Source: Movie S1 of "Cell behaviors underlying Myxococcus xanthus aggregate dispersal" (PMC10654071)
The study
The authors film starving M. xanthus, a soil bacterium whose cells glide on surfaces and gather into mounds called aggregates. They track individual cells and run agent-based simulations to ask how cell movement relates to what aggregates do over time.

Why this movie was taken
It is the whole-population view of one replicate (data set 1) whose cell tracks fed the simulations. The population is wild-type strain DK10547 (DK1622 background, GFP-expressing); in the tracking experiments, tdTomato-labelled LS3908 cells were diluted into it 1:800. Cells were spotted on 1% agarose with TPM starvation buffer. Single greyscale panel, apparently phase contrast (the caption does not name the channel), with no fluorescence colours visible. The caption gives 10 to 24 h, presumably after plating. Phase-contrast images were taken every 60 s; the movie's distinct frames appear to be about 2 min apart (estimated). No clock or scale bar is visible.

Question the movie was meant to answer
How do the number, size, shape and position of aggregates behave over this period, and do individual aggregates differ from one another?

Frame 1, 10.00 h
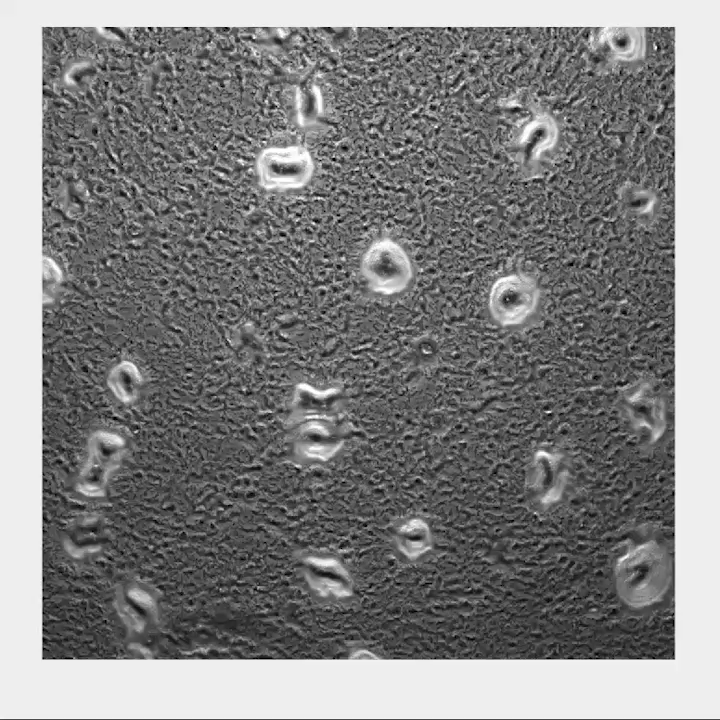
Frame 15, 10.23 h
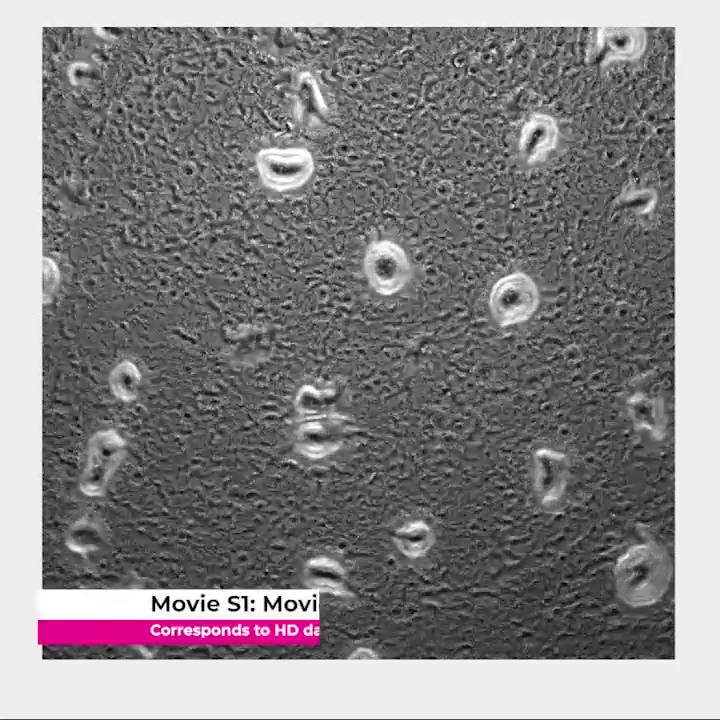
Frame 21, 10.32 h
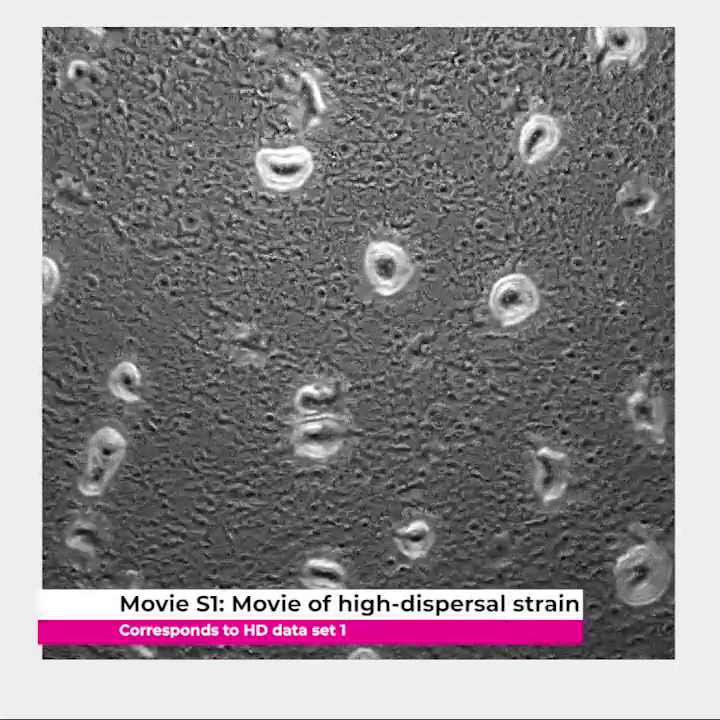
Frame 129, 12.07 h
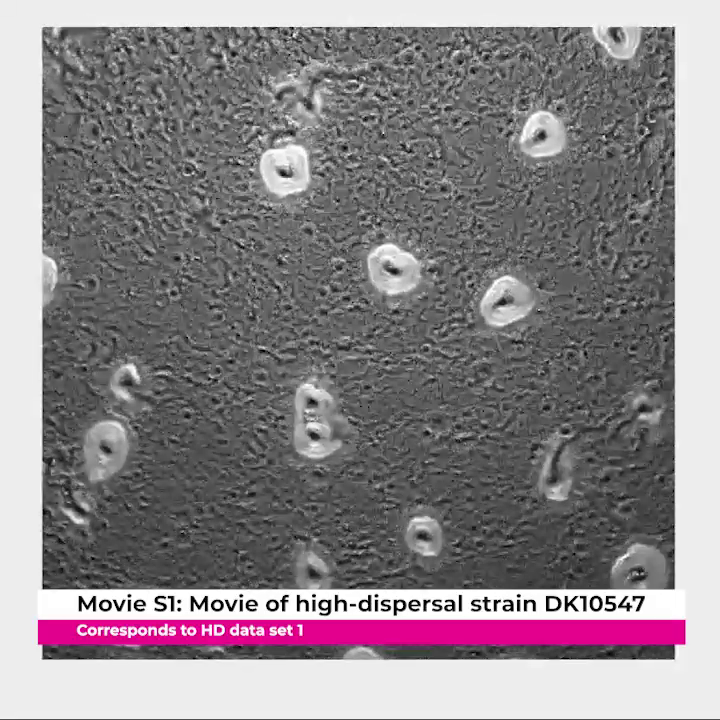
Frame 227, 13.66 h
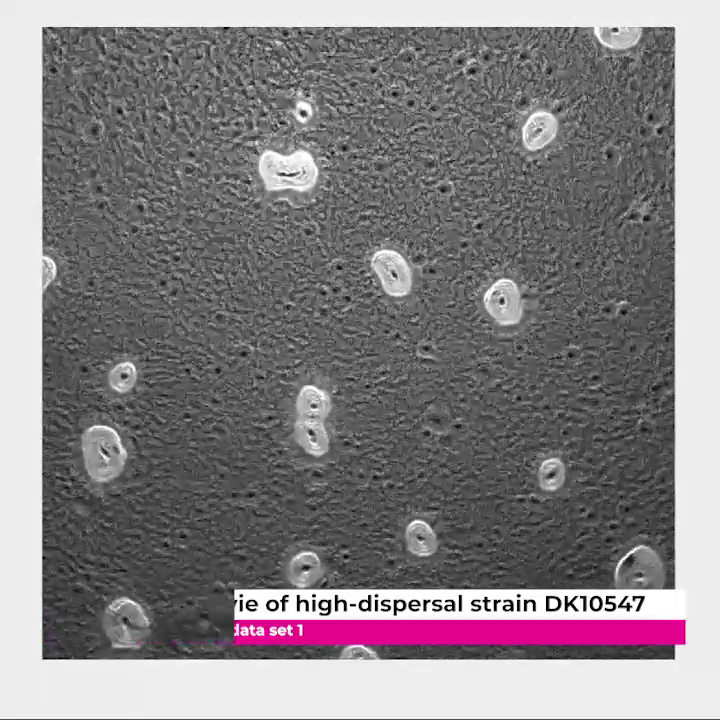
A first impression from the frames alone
Distant weak mounds open and close roughly in step for about two cycles before each stabilises or is lost. Seen: around 10.3 to 10.8 h the left mound is an open C, the top mound is splayed, the lower-left crescent has nearly dissolved and the lower-right mound is open or irregular. By 11.2 to 11.6 h all four are more closed rings or ovals. Around 12.0 h all four open again: the left becomes a C, the top breaks into trails, the crescent breaks into streaks and the lower-right becomes an open streak. By 12.4 to 12.8 h the left, top and lower-right mounds are compact again and the crescent is nearly gone. The notes describe these as separate histories, but the timing looks shared, roughly 1.5 h between openings. Other work shows that cells reverse every several minutes, far faster than this. Inference: this could be a colony-wide modulation of reversals or cell traffic, a damped collective oscillation, or a shared physical input such as temperature or humidity. Only about two cycles in four mounds, so chance alignment is possible.

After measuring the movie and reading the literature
Three small bacterial mounds open together, perhaps by chance
In a film of starving Myxococcus, 3 of the 4 named mounds close and then open at nearly the same times, and 2 of them re-close, but this is about one shared cycle rather than two, is not shared by the other mounds and is mostly no better than chance once the choice of mounds is allowed for.

Tests that could decide the cause cannot be run: there are no movies of the other two high-dispersal replicates, no per-mound cell tracks and no stage logs. What follows is description and chance testing.

Small Myxococcus mounds at 10-13 h rearrange visibly. The left mound goes from nearly closed to a C, closes, opens again at 11.8 h and re-closes smaller. The lower-right mound becomes a closed oval, splits at 11.9 h and re-closes. The top mound closes, breaks into arms at 11.75 h and shrinks to a dot. The field does not move. Compression refreshes every 29 min sharpen some steps but do not create them.

Thus 3 of 4 named mounds share one closing and one opening. Two cycles are clear in 1 of 4. The crescent never closes, and follows top but not the other two in time. Eight other mounds show no significant closure synchrony (r=0.05, p=0.19). Choosing the best three of eleven mounds gives agreement this good often: p=0.09, 0.48 and 0.50 for closure in three windows. Hole volume is kinder, 0.018-0.09, so weak coupling is not ruled out, but a colony-wide oscillation is not supported.

Is there a shared developmental step? Shape-change rates correlate across 15 mounds (p<0.001). Counting mounds shows why: 13 of 13 slow down after 12.8 h, whereas only 7 of 13 reach their fastest change at 11.8-12.7 h. Mounds settle together; they do not all open together. The source paper puts the start of coarsening at 11.5 h in this field, and near unstable or small aggregates the reversal bias is negative by about 12.5 h. That may contribute to openings, but it is an average over mounds and one hour, so the link is untested. The paper's figures that I opened (all six main, five of eight supplementary) do not show rims opening or re-closing.

The other film, of the low-dispersal strain, lacks the 78-min pattern. It does have a 40-45 min modulation of mound contrast (p<0.001), which first looked ordered by distance. Added controls went against that reading: 45 mound-free patches carry the same rhythm, and removing background light takes most of the distance order away. Some mounds do change shape at those times, so either cells move between mat and mounds or a physical input affects both. I keep it only as a weak lead.

Most likely, immature mounds reshape mostly on their own schedules until they settle, and three that matched were picked. Reversible opening of mounds near coarsening is the modest new description.

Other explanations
1) Joint loosening of weak mounds at coarsening onset (about 18%). For: coarsening start 11.5 h in this field; negative bias near unstable aggregates afterwards; 9 of 13 mounds change faster in 11.8-12.7 h than in both flanks. Against: only 7 of 13 peak there; does not explain the first closing; bias minimum follows the opening by about half an hour (1 h averaging).
2) Collective oscillation of cell traffic (about 7%). For: 3 mounds agree; at 55 min 11 of 13 S1 mounds lie within 90 degrees of the mean phase, R=0.55; weak shared band 11.9-14.2 h, p 0.039-0.059. Against: p=0.26 at 10.5-12.6 h, the window at issue; no distance order in S1 (p 0.43 at 55 min, 0.96 at 78 min); periods differ between films.
3) Shared physical or optical input (about 7%). For: S2 background luminance leads pooled mound contrast by about 7 min, r=0.89. Against in S1: mound contrast barely follows the background, r=0-0.19 before 14 h. No logs.
4) Codec or focus alone (about 3%). For: refresh steps. Against: openings run across frames, no drift.

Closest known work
Nearest: PMC10654071 (source, opened): same field; unstable aggregates lose inward bias after coarsening starts and disperse, partly in waves. New here: description of 3 mounds opening, 2 re-closing. Not new: that weak mounds destabilise around then.
PMC11496945 (opened by keyword): low-density M. xanthus groups merge, dissociate and change back and forth; same reversibility, other density, no synchrony found in the passages.
PMC12368150 (opened by keyword): transient streams and aggregate initiation; no synchronous mounds in passages read.
PMC11754464 (opened by keyword): random polarity fluctuations start new layers; thin layers, not mounds.
Abstract only: PMC4415783 (circular aggregates by short-range guiding), PMC7363006, PMC8468851, PMC3459850 (rippling).

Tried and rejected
Uncorrected shift and phase-randomised tests on the reader's mounds (p<=0.02): circular, replaced by selection-corrected maxima. Joint remodelling of many mounds near 12.2 h, my earlier main reading: narrowed after per-mound counts, 7 of 13. Neighbour-ordered phase wave in S2, my earlier lead: weakened by mound-free controls and luminance regression. Undetrended correlations: dominated by shared development. First selection script failed on formatting, rerun. Hand-placed S2 regions partly missed mounds, replaced by automatic peaks. Drift rejected. GFP exposure every 15 min does not match 78 min (inference). Positive control: the barrier measure reads the visibly closed and open left and lower-right rings correctly.

